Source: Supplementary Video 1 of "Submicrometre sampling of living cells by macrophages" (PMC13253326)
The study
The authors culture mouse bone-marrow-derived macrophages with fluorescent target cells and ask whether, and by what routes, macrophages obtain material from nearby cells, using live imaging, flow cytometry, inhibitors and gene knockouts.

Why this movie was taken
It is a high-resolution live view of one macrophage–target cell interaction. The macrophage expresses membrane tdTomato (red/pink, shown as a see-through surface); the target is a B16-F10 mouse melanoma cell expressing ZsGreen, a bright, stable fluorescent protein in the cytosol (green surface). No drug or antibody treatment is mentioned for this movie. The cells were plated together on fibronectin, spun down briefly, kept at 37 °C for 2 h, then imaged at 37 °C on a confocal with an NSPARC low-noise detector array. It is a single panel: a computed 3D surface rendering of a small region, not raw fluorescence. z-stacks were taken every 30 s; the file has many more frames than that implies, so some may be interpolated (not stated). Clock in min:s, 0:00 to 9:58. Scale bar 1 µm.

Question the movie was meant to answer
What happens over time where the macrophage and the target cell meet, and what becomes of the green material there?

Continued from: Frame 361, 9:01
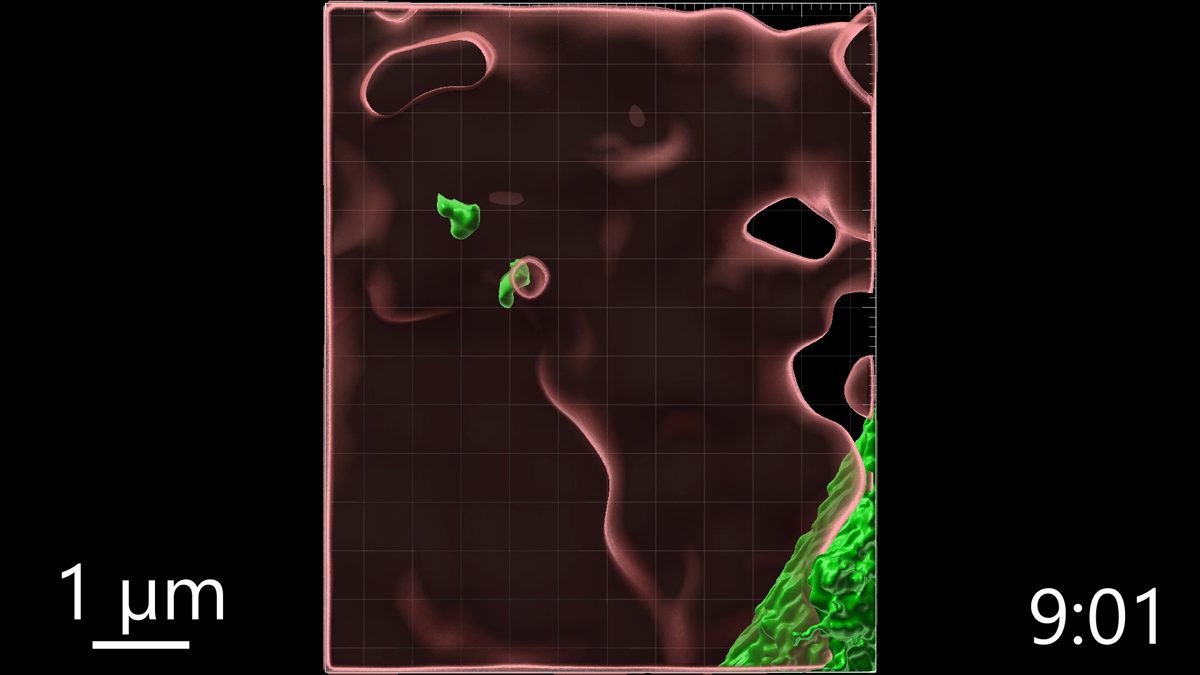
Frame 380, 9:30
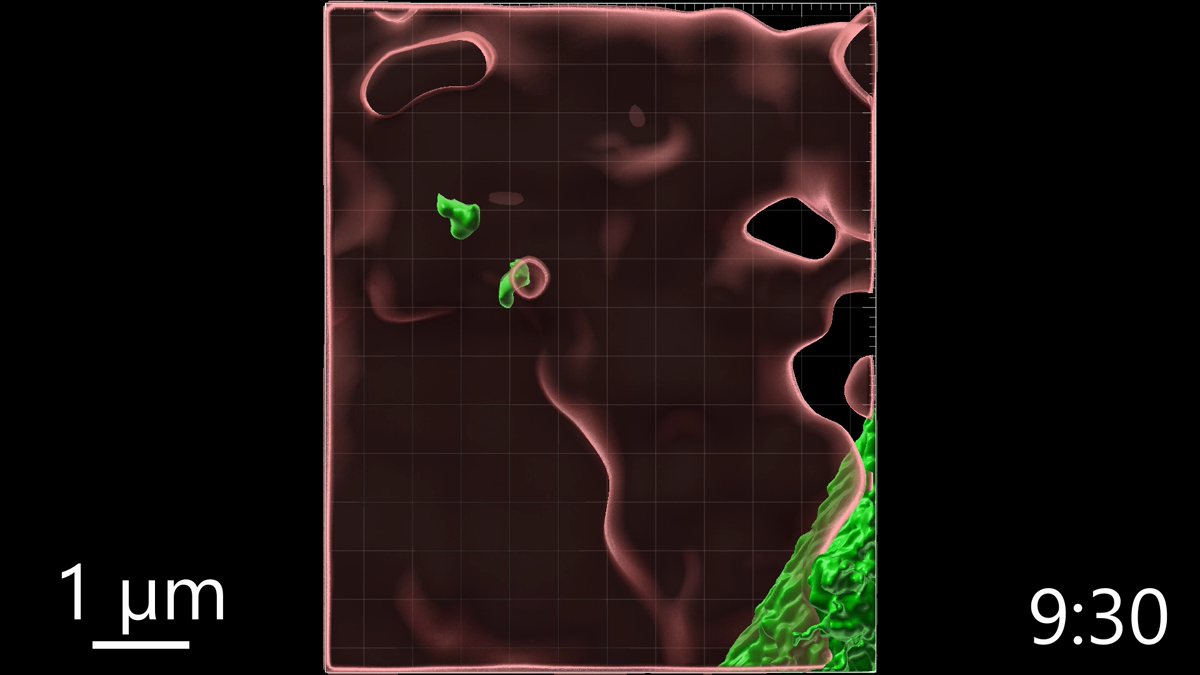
Nothing new can be read about the macrophage or its captured melanoma cytoplasm in this interval. Both ZsGreen pieces, the round macrophage profile over the nearer one, the gaps by the tumour flank and even the fine relief of the melanoma surface are identical to those at 9:01. Living membranes that were remodelled by a micrometre or more between earlier stacks would not freeze so exactly, so this is almost certainly the same z-stack still on display just before the next one.

The stillness is therefore not evidence that the pieces are stably held or that macrophage ruffling has stopped. The division of the fragment and the ring's partial overlap each still rest on a single time point. An earlier split of this fragment rejoined by the next stack, so a hidden neck remains possible, and sealed uptake remains unproven.

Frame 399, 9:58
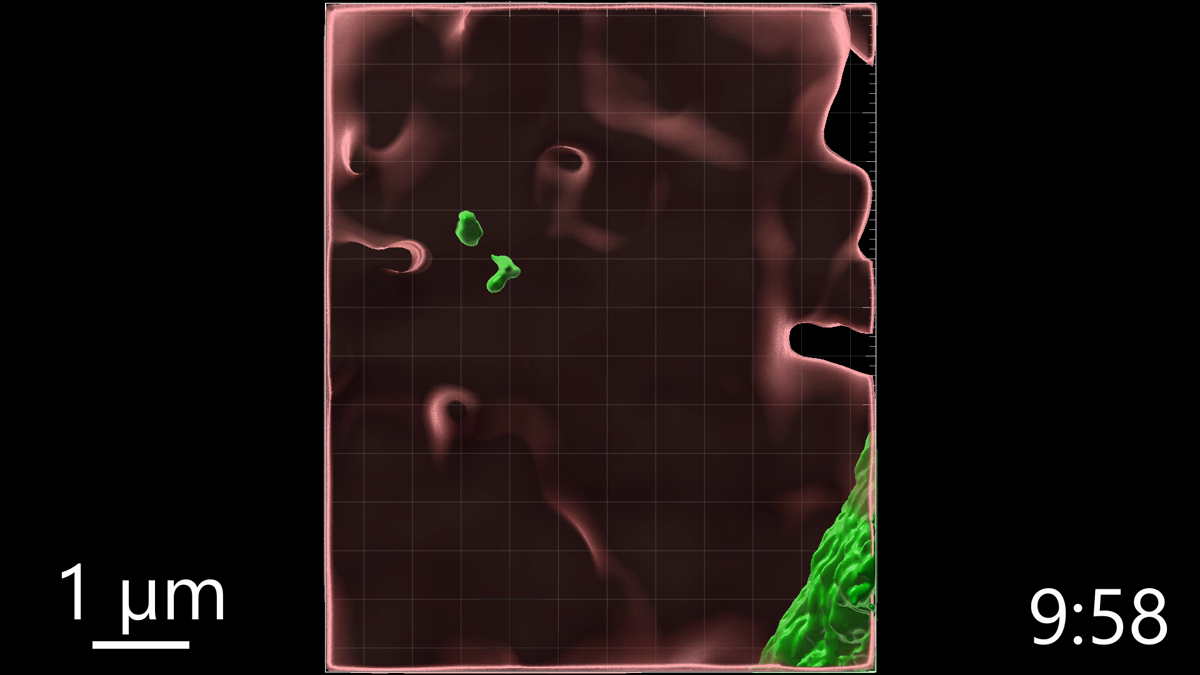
The macrophage still holds the melanoma cytoplasm as two pieces, so the division at 9:01 has now lasted into a second, independent stack, unlike the 6:31 split. Each piece is about 0.35–0.4 µm long. Their gap has shrunk from about 0.5 to 0.2 µm as both moved inward, so a recoiling hidden thread or a shared macrophage compartment remains possible. They look slightly smaller, perhaps from rounding, reorientation or dim parts falling below threshold.

The ring over the nearer piece has gone, so it was not a lasting visible enclosure. Neither piece has a rim, and sealed uptake stays unproven.

The macrophage has spread over most of the gaps, leaving a slit about 0.4 µm wide near the tumour cell, whose margin retreated about 0.3–0.4 µm. The pieces lie nearly 4 µm away without a tether. Overall, the movie best supports a pulled or extended tumour protrusion leaving a fragment with the macrophage, resembling trogocytosis; the exact moment of scission was not resolved.

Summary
The macrophage keeps remodelling its membrane against the melanoma cell, often by 1–3 µm between 30 s stacks, probably through actin-driven ruffling. At their contact, a thin process of ZsGreen-filled melanoma cytoplasm reaches into the macrophage's territory. It is beaded at 0:00, continuous by 1:00 with its tip under macrophage membrane, veiled from root to tip by 2:00, and a rod about 1.8 µm long at 2:30. Pulling by the macrophage or extension by the tumour cell could each produce it; in antibody-coated B cells, targets form reversible protrusions that macrophage ruffles then capture [PMC3022012].

The process pearls, shows gaps and recovers until about 3:31, when its tip separates. By 5:01 a small piece lies 1.4 µm beyond a process that still reaches out from the tumour cell. That process shrinks at 5:31 and is gone by 6:01, while the piece stays behind. The fragment then changes shape but hardly moves (7:31), and appears as two pieces at 9:01 and 9:58. Meanwhile the melanoma margin retreats by almost 3 µm. Macrophage membrane covers the fragment throughout, but the rims and hollow profiles that come and go nearby never close around it.

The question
Partly answered. Melanoma cytoplasm extends beneath the macrophage's near surface at their contact, and a small part appears to stay there when the process is lost. The key evidence is the attached process at 2:30, the separate piece at 5:01, its persistence without a visible tether from 6:01, and the two pieces about 4 µm from the tumour cell at 9:58. The pieces lie behind a single sheet of macrophage membrane, probably with the opposite face behind them, so they look held within the macrophage's outline rather than on top of it. The veiled tumour margin shows the same single sheet, however, so a fold or limited depth resolution could give this without a sealed compartment. This resembles trogocytosis. The movie does not resolve the moment of scission, exclude threads too thin to render, show who generated the force, or prove internalization. The fragment's fate, including degradation, lies beyond the movie.

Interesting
1. The tether's breaks are often reversible: gaps at 1:30 and 4:31 are followed by a continuous process. Pearling under tension, with necks too thin to render, could explain this (moderately confident). In the study's faster lattice light-sheet movie, a detached piece also looks single, then double, then single again. Faster imaging of raw ZsGreen with a melanoma membrane marker would reveal hidden necks; photobleaching the far piece would test whether cytoplasm still flows.

2. The melanoma margin retreats about 2.8 µm, roughly 2.4 µm of it after 3:00, while the fragment stays within about 1 µm of the tether tip seen at 2:00. Macrophage anchoring plus tumour-cell retraction could supply the scission force, although the apparent break at 4:31 came with little retreat. The relative displacement is clear; its cause is uncertain. Fiducial beads, traction imaging and actomyosin inhibition in either cell type would test it.

3. The fragment seems to grow after separating: from about 0.4 µm long and 0.07 µm² in outline (5:01) to 1.1 µm and 0.27 µm² (8:31). The piece at 3:31 already covered 0.23 µm², so the bead at 5:01 may have been only the rendered part of it. Stretching, merging with dim pieces or a hidden supply could also explain this (low confidence, because thresholding affects apparent size). Integrated raw fluorescence would show whether its ZsGreen content really changed.

